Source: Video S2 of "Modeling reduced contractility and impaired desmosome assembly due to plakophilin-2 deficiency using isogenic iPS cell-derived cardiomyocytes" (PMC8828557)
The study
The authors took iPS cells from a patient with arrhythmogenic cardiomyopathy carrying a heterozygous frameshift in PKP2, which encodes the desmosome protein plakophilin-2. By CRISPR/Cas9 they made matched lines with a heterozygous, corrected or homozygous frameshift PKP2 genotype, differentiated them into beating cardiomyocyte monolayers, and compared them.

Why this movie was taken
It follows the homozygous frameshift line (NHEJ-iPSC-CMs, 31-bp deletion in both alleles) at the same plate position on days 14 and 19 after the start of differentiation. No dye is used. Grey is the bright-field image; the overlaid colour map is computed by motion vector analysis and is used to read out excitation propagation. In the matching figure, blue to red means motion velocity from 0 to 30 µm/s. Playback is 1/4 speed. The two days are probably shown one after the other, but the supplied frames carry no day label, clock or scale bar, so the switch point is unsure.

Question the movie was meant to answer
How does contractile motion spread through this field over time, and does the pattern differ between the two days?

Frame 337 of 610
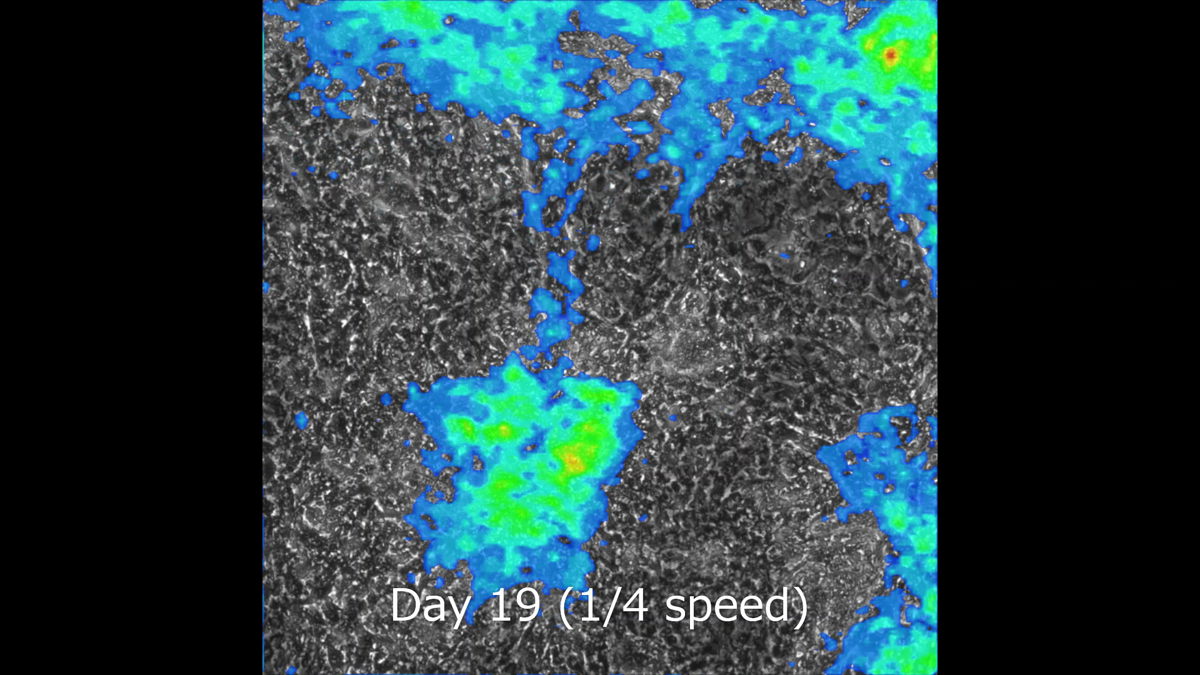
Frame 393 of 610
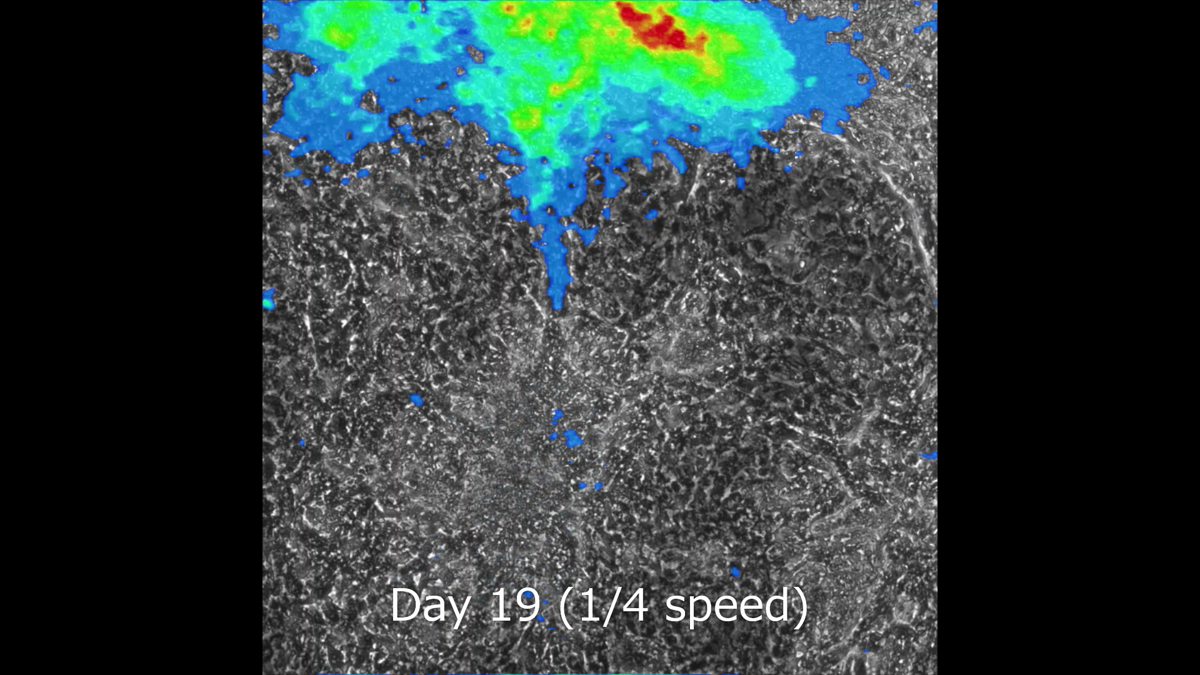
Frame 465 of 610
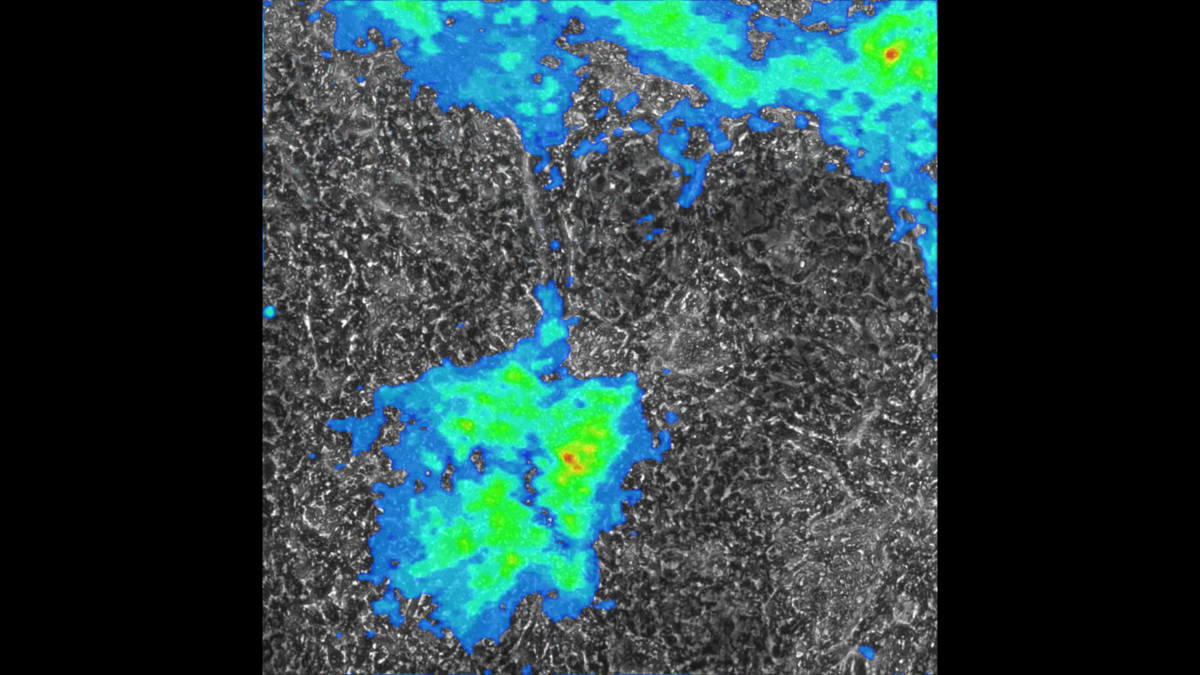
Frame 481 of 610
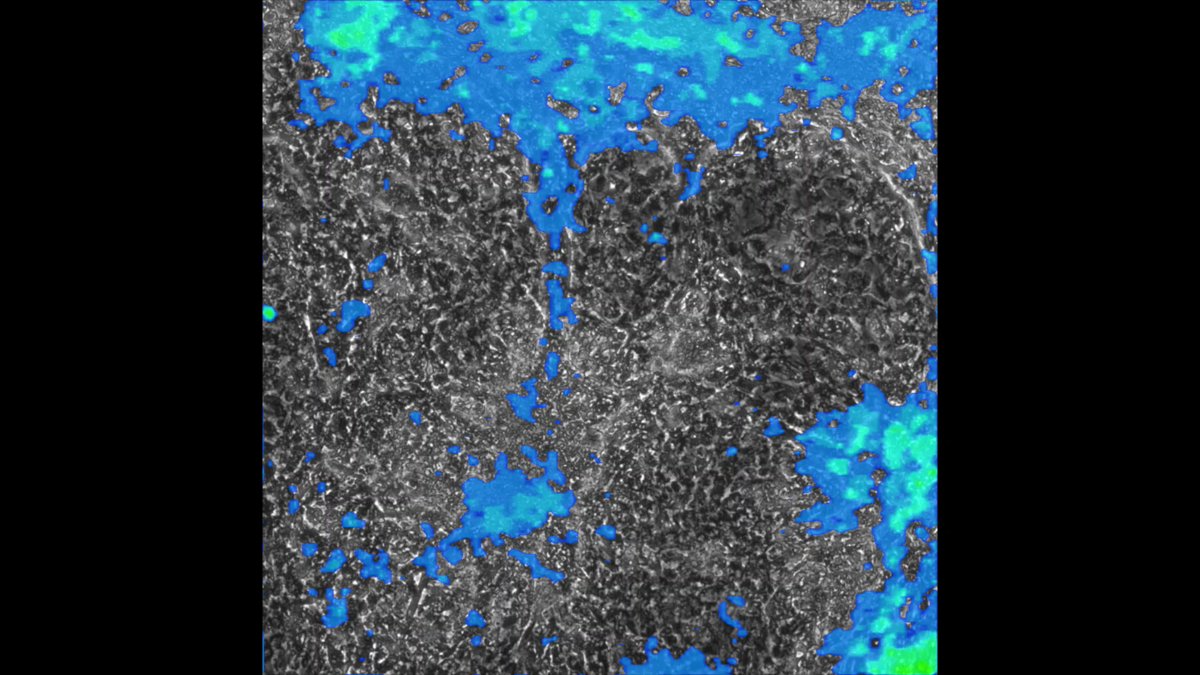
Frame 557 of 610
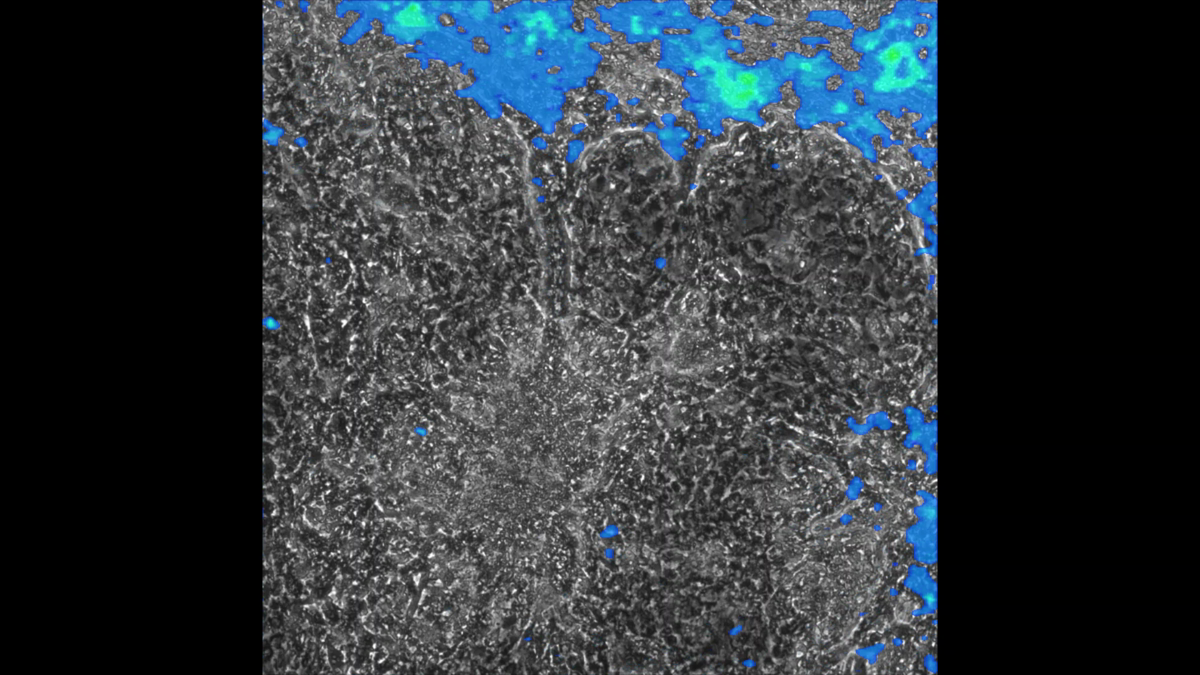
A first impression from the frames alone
The central patch contracts on only every second band beat on day 19. Seen: the edge band fires about every 63 frames, but the patch contracts only around frames 339, 467 and 591. It is silent on the intervening beats (393-450, 522-556) while the band and lateral margin move. On day 14 it contracted once per band beat (57, 117, 181, 241). Known: narrow-to-wide geometry can give 2:1 block in human iPS cell-derived cardiomyocytes when paced fast. Inference: the strand-patch link fails on alternate beats, or the patch is still refractory. Excitation without visible shortening, or a slow patch pacemaker locked to the band, is not excluded by three conducted beats. PKP2 loss is not shown to be the cause.

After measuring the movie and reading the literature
Heart-cell patch skips every second beat
In one field of human heart cells lacking plakophilin-2, a patch fed through a narrow strand moved on all 4 complete beats on day 14 but on 3 of 5 beats, strictly alternating, on day 19, which the paper itself already describes as 2:1 conduction block.

The observation holds, and the source paper already states it. Electrical block itself is inferred: no voltage, calcium or pacing record of this field exists to test it.

In one field of a homozygous PKP2-frameshift culture, a band of beating cells along the top edge feeds a central patch through one narrow strand. On day 14 the patch answered 4 of 4 complete band beats at nearly equal strength. On day 19 it answered 3 of 5 (329, 453, 581) and stayed still on 2 of 5 (393, 517), strictly alternating. A sixth beat, before the clip starts, was probably skipped too, since the patch relaxation is missing. On conducted beats 90-96% of the patch is coloured; on skipped ones at most 2%. The bright-field texture moves about 0.6 pixel when the patch beats and at most 0.05 when it skips. A period screen on raw pixels gives 16 pictures for the band and 31-32 for 42 of 42 patch blocks on day 19, and 15 for 42 of 42 on day 14.

Strand motion is present on 5 of 5 beats and ends where the strand opens into the patch. The band-to-patch lag on the 3 conducted beats is 8.1-8.5 frames, which argues against a free-running patch pacemaker. Excitation without shortening remains possible. Whether the cause is geometry, refractoriness, weak coupling or PKP2 loss is untested.

Some measurements cut against a simple story of worsening conduction. Passing beats are not slower on day 19 than on day 14 by the measures used, although thresholds and tissue shape differ. A thin left-hand fibre already alternated on day 14, strong near 85 and 205 and nearly absent near 25 and 145. And 0 of 3 other movies, including the other homozygous field, showed a half-rate region.

The Video S2 legend reads: 'At day 19, intermittent excitation propagation (2:1 conduction block) in the same fiber structure was observed'. Fig 2D shows one blocked day-19 beat; Fig S3A shows slower day-28 propagation in the homozygous line; Fig 6E gives single still maps after gene delivery. Beyond the source, the nearest paper opened is PMC6610482, with 2:1 block at a narrow-to-wide transition in human iPS-derived atrial-like cells under fast pacing. Reduced conduction velocity without PKP2 is also published (PMC10932571). What is left is minor: the left fibre on day 14, and passing beats that show no slowing.

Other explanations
1. Patch is excited on every beat but shortens only on alternate ones, about 9%. For: motion is not voltage, and this cannot be tested here. Against: silence is complete on 2 of 2 skipped beats (at most 0.05 px), and the left fibre reached after the patch skips too.
2. Slow pacemaker within the patch, about 4%. For: only three patch beats. Against: band-to-patch lag varies by 0.4 frame over 3 of 3 beats.
3. Display threshold, splice or looping artefact, about 1%. Against: bright-field registration, raw-pixel screen and non-identical repeats.
4. Passive pull by the band produces the patch motion, about 1%. Against: band peak is the same on skipped (0.56, 0.47) and conducted beats (0.48, 0.53, 0.55).

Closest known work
Nearest: PMC8828557 (source, opened): the same event in the same movie, named 2:1 conduction block. Nothing of the main claim is left as new.
PMC6610482 (opened): human iPS-derived atrial-like cardiomyocytes on a narrow-to-wide pattern show 2:1 block a little beyond the transition, by optical mapping. Same: geometry and 2:1 ratio. Differs: no PKP2 mutation, and block only at fast pacing (figure legend: 2:1 at 6.5 Hz or thereabouts in a 5-7 Hz series), whereas here no pacing is mentioned.
PMC10932571 (passages read): PKP2-/- micro heart muscle has lower conduction velocity and no functional sodium current. Differs: no alternating block in the passages read.
PMC11041734 (search abstract only): PKP2 restoration improved sodium conduction in mutant iPS cardiomyocytes.
Left as new: only the left-hand fibre that alternates on day 14 and the absence of visible slowing on the conducted beats, each from one field.

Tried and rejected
Held frames, day cut, splices and looped cycles checked. Sub-threshold patch motion on skipped beats: none above 0.05 px. Half-rate areas in S1, S3, S4: none convincing; a 13-block island in S1 day 14 scored period 45, but its trace beats about every 23 frames. Positive control of the screen on Video S2 passed, 42 of 42 patch blocks. Slower conduction on passing beats was looked for and not found. Times are left in frames because the file's frame rate was not established.

